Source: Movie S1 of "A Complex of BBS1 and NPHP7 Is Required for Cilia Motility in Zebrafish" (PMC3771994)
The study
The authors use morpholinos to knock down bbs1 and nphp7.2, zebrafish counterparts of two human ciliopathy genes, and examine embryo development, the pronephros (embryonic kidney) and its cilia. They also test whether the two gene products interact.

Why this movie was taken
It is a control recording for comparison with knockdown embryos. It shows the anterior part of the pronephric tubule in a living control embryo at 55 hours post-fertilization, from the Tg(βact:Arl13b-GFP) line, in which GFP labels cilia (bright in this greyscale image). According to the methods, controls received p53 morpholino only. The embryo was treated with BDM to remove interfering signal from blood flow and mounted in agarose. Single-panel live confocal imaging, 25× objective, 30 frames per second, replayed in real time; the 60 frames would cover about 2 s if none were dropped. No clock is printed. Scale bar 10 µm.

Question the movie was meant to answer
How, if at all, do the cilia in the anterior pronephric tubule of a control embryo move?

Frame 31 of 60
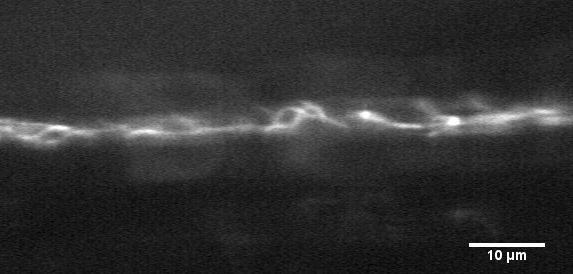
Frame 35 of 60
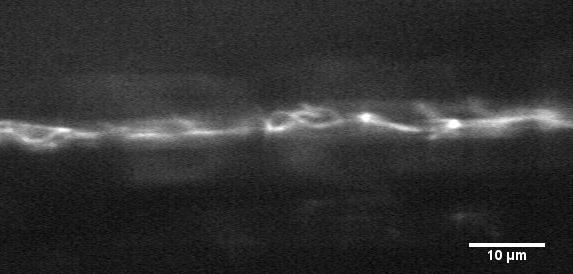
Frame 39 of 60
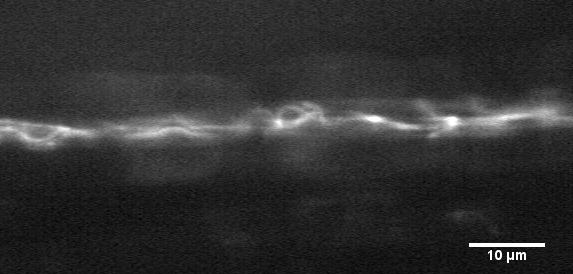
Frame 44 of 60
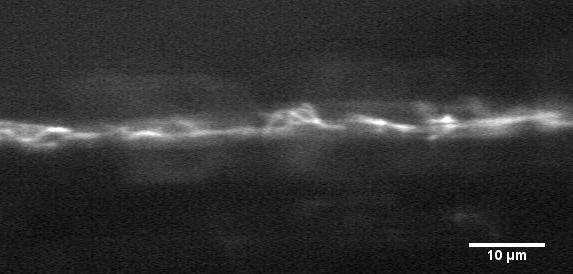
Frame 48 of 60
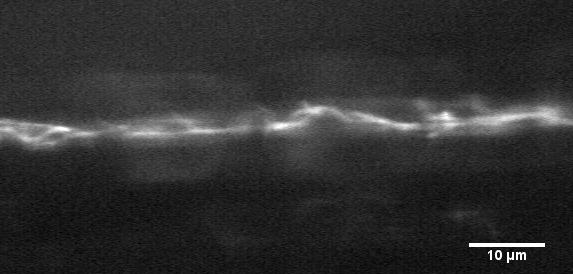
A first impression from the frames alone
Two adjoining stretches appear to fall into step in the second half, although the movie as a whole suggests independent pacing. In the contact sheets the bright spot at the neighbour's upper shaft and the compact spot among the stubs are present together at about frames 31, 35, 39, 43, 50, 54 and 58, roughly one joint return per 3.9 frames. My earlier measurements had the stub cilia drifting from about 9 to 7.5 Hz in the first second (or about 21 to 22.5 Hz if undersampled), ending near the neighbour's 7.75 Hz. Drift followed by a held phase is what frequency pulling and partial entrainment would look like. It would qualify the summary's statement that the stretches are not locked: coupling may be present between these two and absent toward the mid-tubule group. The neighbour's lower end hardly moves and lies on the stub side, so the two may also share a cell or bundle. A chance meeting of two similar frequencies is the main alternative, because about seven cycles cannot exclude it.

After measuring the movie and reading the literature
Two kidney cilia groups briefly keep pace
In one recording of a living zebrafish embryo's kidney tubule, two neighbouring groups of beating cilia slid past each other and then kept a nearly fixed timing for about 1.4 seconds, but two seconds of film cannot show whether one group influences the other.

Motile cilia in the zebrafish pronephros drive fluid toward the cloaca. The first reader suggested that two adjoining stretches of one control tubule, a sloping cilium or bundle ('the neighbour') and a compact group among short stubs, fall into step and may be weakly entrained. The decisive test, several holds at one lag separated by whole-cycle slips, cannot be run here: there is one pair, one slip and one hold in 2 s. None of the five other movies opened offers a comparable pair.

The timing itself is real. Both spots can be followed through all 60 frames. The field bounces at about 3.3 Hz. After correction the neighbour beats at an apparent 7.75 Hz and the stub group slows from about 8.7 to 7.8 Hz. Their phase difference moves about 0.6 cycle, mostly over frames 6-24, then stays within +/-0.1 cycle for 41-42 frames, with or without motion correction.

Cause is untested. A hold alone is weak evidence: each group is regular by itself, keeping phase with an imaginary clock for 45-46 and 60 frames. Cilia from different movies, matched for net drift, hold as long in 24 of 204 surrogates, and a distant pair in this movie holds for 42 frames. Unmatched, the ten cross-movie pairs with near rates held for only 14-33 frames.

Other measurements favour coupling. While the stub ran fast the neighbour ran slow (8.77 against 7.29 Hz), then both converged, as mutual pulling predicts. Opposite changes this strong occurred in 2.9% of surrogates, and in none of 204 together with so long a hold. In simulation the joint pattern appeared in 0-1.6% of uncoupled runs, 18-52% at the fitted coupling and 4-12% at half of it. But I chose the pattern and fitted the coupling on the same data.

I first counted the lack of shared timing errors during the hold (r -0.43 to 0.22) against coupling. Simulation shows that coupled and uncoupled pairs barely differ in this over 36 frames, so I withdraw it. Chance and coupling are left nearly even, about 50% to 45%.

The source paper calls these cilia only regular and normal; neither the text read nor Figs 6, 7 and S9 give timing. Local synchrony is known in zebrafish nose and lock-and-slip in algal flagella; only the setting would be new. True rates may be near 22 Hz (inference). Recording 10-20 s at 300 frames per second with cell borders labelled would decide.

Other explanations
1. Weak reciprocal coupling, relaxing into a held lag (about 45%, raised from 30% after). For: an Adler-type phase model fits with rms 0.036 cycle against 0.153 for constant drift, with two more parameters. Rate changes are opposite: whole-movie detrended phase r -0.85, equalled or exceeded in 2.9% of surrogates. In simulations the joint pattern (hold of at least 41 frames and r of -0.78 or below) appears in 18-52% of runs at the fitted coupling, 4-12% at half that coupling and 0-1.6% with none. Against or weakening: the pattern was picked after seeing the data, the coupling value was fitted to the same data, simulated noise is simple diffusion, and n is 1 event. No shared wobble in the hold (four ROI pairs, r -0.43 to 0.22; two parts of one structure r 0.78 and 0.94), but this test has almost no power: simulated coupled pairs at the fitted strength give r of 0.22 or below in 42-53% of runs and uncoupled pairs in 60-66%. I therefore withdraw it as evidence against coupling.
2. Same cilium or rigid bundle seen twice (about 3%): phases move about 0.6 cycle apart. One multiciliated cell with imperfect coordination stays possible and would be a form of rival 1; cell borders are not labelled.
3. Artefact (about 2%): bounce removal leaves the hold unchanged, and other groups run at 7.05, 6.85 and 9.11 Hz at the same time.
4. Aliasing: true rates may be near 22 Hz. The hold survives if both are aliased alike; if only one is, their true rates differ (inference, untested).

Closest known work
Nearest by tissue, PMC9940908 (opened in passages): zebrafish nose, cilia synchronised only locally in frequency patches near 25 Hz. Same: neighbouring stretches keep their own rates and only local synchrony. Differs: organ, high-speed coherence measurements; the passages read describe no slip-then-hold between two groups.
Nearest by dynamics, PMC4113993 (opened in passages): Volvox flagella at intermediate spacing show short synchrony broken by phase slips, drift when far apart. Same: the drift/hold pattern. Differs: isolated cells, about 100 s records, separation varied, coupling tested.
PMC3973360 (opened in passages): Chlamydomonas lock and slip; the trans flagellum beats faster during a slip. Differs: one cell, thousands of beats.
PMC9844391 (opened in passages): review; coordinated pronephric beating by 50 hpf, no phase data in the passages.
PMC7616080: opening of abstract only, not opened.
Left as new: only the setting, a slip-then-hold between two groups in a vertebrate kidney tubule, seen once.

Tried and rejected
Whole-field motion as cause of the hold (rejected). Duplicate frames (none). Repeat in other movies (no suitable pair). Raw fixed-box spectra, contaminated by the 3.3 Hz bounce, replaced by motion-corrected traces. Shared-wobble test: first used against coupling, then withdrawn because simulation showed almost no power. Time-reversed pairing: neighbour against reversed stub holds 43 frames if a 0.2 Hz offset is allowed, 27 without. True beat rate was not recoverable at 30 fps.

